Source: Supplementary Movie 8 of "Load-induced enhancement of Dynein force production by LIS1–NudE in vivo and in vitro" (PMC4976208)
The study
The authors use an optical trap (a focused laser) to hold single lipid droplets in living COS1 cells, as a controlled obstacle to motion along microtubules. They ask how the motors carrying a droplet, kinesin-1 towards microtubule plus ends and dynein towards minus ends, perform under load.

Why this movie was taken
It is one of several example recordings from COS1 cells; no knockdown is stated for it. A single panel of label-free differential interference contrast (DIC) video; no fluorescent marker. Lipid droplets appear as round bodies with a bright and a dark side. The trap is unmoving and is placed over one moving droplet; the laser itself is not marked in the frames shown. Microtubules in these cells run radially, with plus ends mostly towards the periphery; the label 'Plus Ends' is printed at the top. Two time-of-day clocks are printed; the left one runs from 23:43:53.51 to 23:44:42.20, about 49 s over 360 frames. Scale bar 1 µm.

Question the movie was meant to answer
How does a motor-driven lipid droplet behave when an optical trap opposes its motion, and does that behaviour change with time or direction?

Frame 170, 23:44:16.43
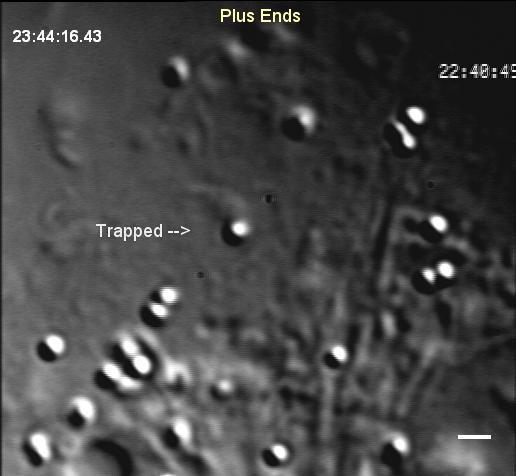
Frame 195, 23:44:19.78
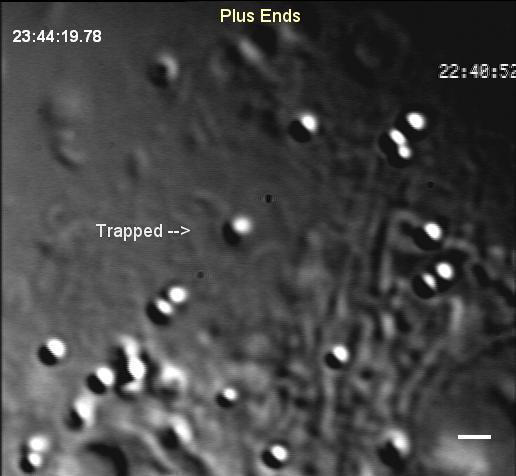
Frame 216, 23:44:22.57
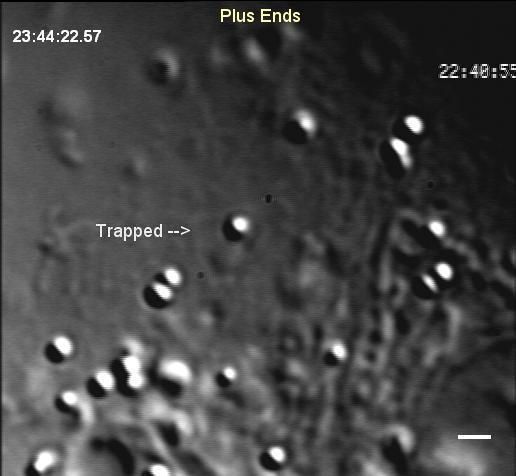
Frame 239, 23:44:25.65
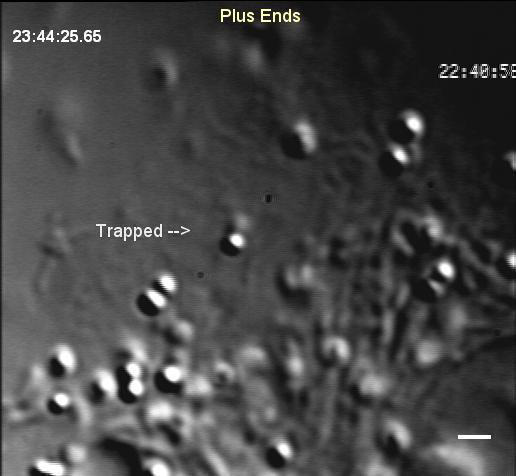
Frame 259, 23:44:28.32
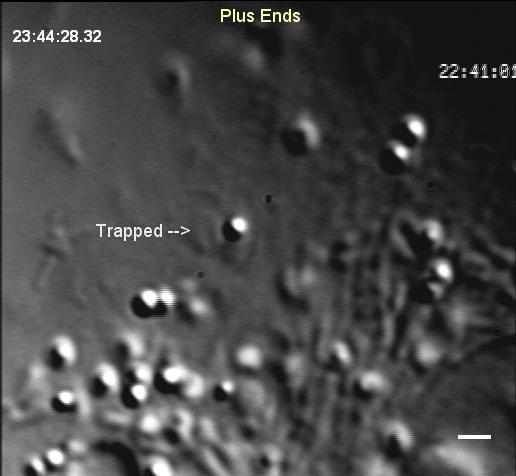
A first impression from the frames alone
Inward excursions of the held droplet grow: about 0.12 µm, then 0.5 µm, then about 1.0 µm with escape. Seen: after about 20 s of near stillness, the droplet makes a brief inward tug (about 0.12 µm, lost within 0.3 s). It then makes a 0.5 µm pull that holds for a second or more, and finally runs about 1.0 µm out of the trap. No clear outward excursion occurs. Established: displacement in a trap reports load only within the trap's near-linear range. Inference: a dynein team may strengthen or hold on longer after repeated loading, for example by recruiting motors or regulators or by becoming harder to detach. With three events in one droplet, a chance ordering or a weakening trap fits equally well.

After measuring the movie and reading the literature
Trapped fat droplet pulls harder, then escapes
In one living cell a fat droplet held by a laser tugs inward by about 0.13 µm, later by 0.5 µm, and finally walks out of the trap; it is an example of the load-adaptation effect that the source paper was written to report, and this one clip cannot show the cause.

One clip of one droplet cannot test the proposed cause: it gives no force, no stiffness and too few attempts. What it shows is real. A lipid droplet in a COS1 cell, held by a fixed laser trap, rests for about 20 s within roughly 18 nm (SD). It then tugs 130 nm towards the cell centre for about 0.4 s, later pulls 501 nm in an event of about 3 s, and finally walks more than 1 µm away. No comparable outward pull occurs. Neighbours and camera dust do not share the motion. A single-frame 89 nm tug at frame 290, missed by the first reader, makes the order 130, 501, 89, escape: 4 of 6 pairs rise, P = 0.375 for random order.

That dynein teams hold on better after repeated loading is the source paper's own conclusion. Fig. 1a,b and Supplementary Figs 1d and 2a plot such traces; Fig. 1b even has a small third attempt before escape. Over many droplets, minus-end escape rises with attempt number, plus-end escape does not, and the rise is lost without LIS1 or NudE/NudEL. Persistence about doubles with a smaller gain in force. One detail runs the other way: long plus-end events also go from 17% to 35% over five attempts, on small counts. A 2019 follow-up adds CDK5 and 14-3-3ε.

Displacement is not load here. The paper places peak trapping force near 0.2 µm, so both large excursions lie where distance no longer reports force. Of four other no-knockdown movies, 1 repeats a smaller failed inward pull and then escape; 2 leave without a clear failed inward pull; 1 shows its largest pull first. The single LIS1-knockdown movie opened never escapes, as reported.

A weakened hold is a serious rival for this clip. A blurred second body is visible at the trap from about frame 233, and frame-to-frame jitter rises about 1.5-2 fold between the second pull and the escape. Jitter had not risen before the second pull, the slower wander did not grow, and the overlapping body may add tracking noise, so this neither explains the 501 nm pull nor can be excluded for the escape. The body's arrival could not be dated. The slow 1.3 s return from 501 nm is unexplained but has ordinary candidates.

Verdict: a real observation and the headline of the paper; the mechanism is untested in this movie, and little is new.

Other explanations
(a) The trap held the droplet less firmly, because a second body shared it or focus changed: about 25%, raised after a new test. For: a blurred body at the trap from about frame 233; frame-to-frame jitter, as step SD/√2 in x, y, was 4.9, 5.9 nm (frames 105-167), 5.0, 6.3 (174-227), then 7.4, 8.8 (262-289) and 9.8, 11.7 (291-302), so it rose about 1.5-2 fold between the second pull and the escape. Against: no rise before the 501 nm pull (4.2, 4.4 nm at frames 200-227); detrended y SD is flat at about 11-12 nm; the overlapping body could itself add tracking noise; autofocus lock reported. (b) Chance order of attempts: about 20%. For: P = 0.375, s4. Against: the paper's population counts and knockdowns. (c) Tracking or stage artefact: under 2%. (d) Elastic link to the body left behind: untested; it would not by itself give growth.

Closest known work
PMC4976208 (source, opened): same phenomenon, cell type, trap and cargo, with forces over many droplets instead of displacement in one. Nothing is left as new in the main claim. PMC6335402 (opened at passages): dynein-driven droplets in COS-1 increase force and persistence at each attempt; needs CDK5, 14-3-3ε and KIAA0528; extended to lysosomes and mitochondria. PMC5954897 (search opening only): opposing motors on phagosomes against a trap in vitro; a different question.

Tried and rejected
Stage drift or whole-field motion: rejected. My earlier view that resting jitter did not change: wrong, it rose after the second pull. Dating the second body's arrival by a residual at matched displacement: the picture suggested absence at frame 170, the numbers overlap, so undecided; a fixed patch was dominated by the droplet's own bright lobe. Growth with attempt across example movies: not consistent. Order test: not significant. Searches for a second organelle in the trap or slow retraction: nothing relevant.

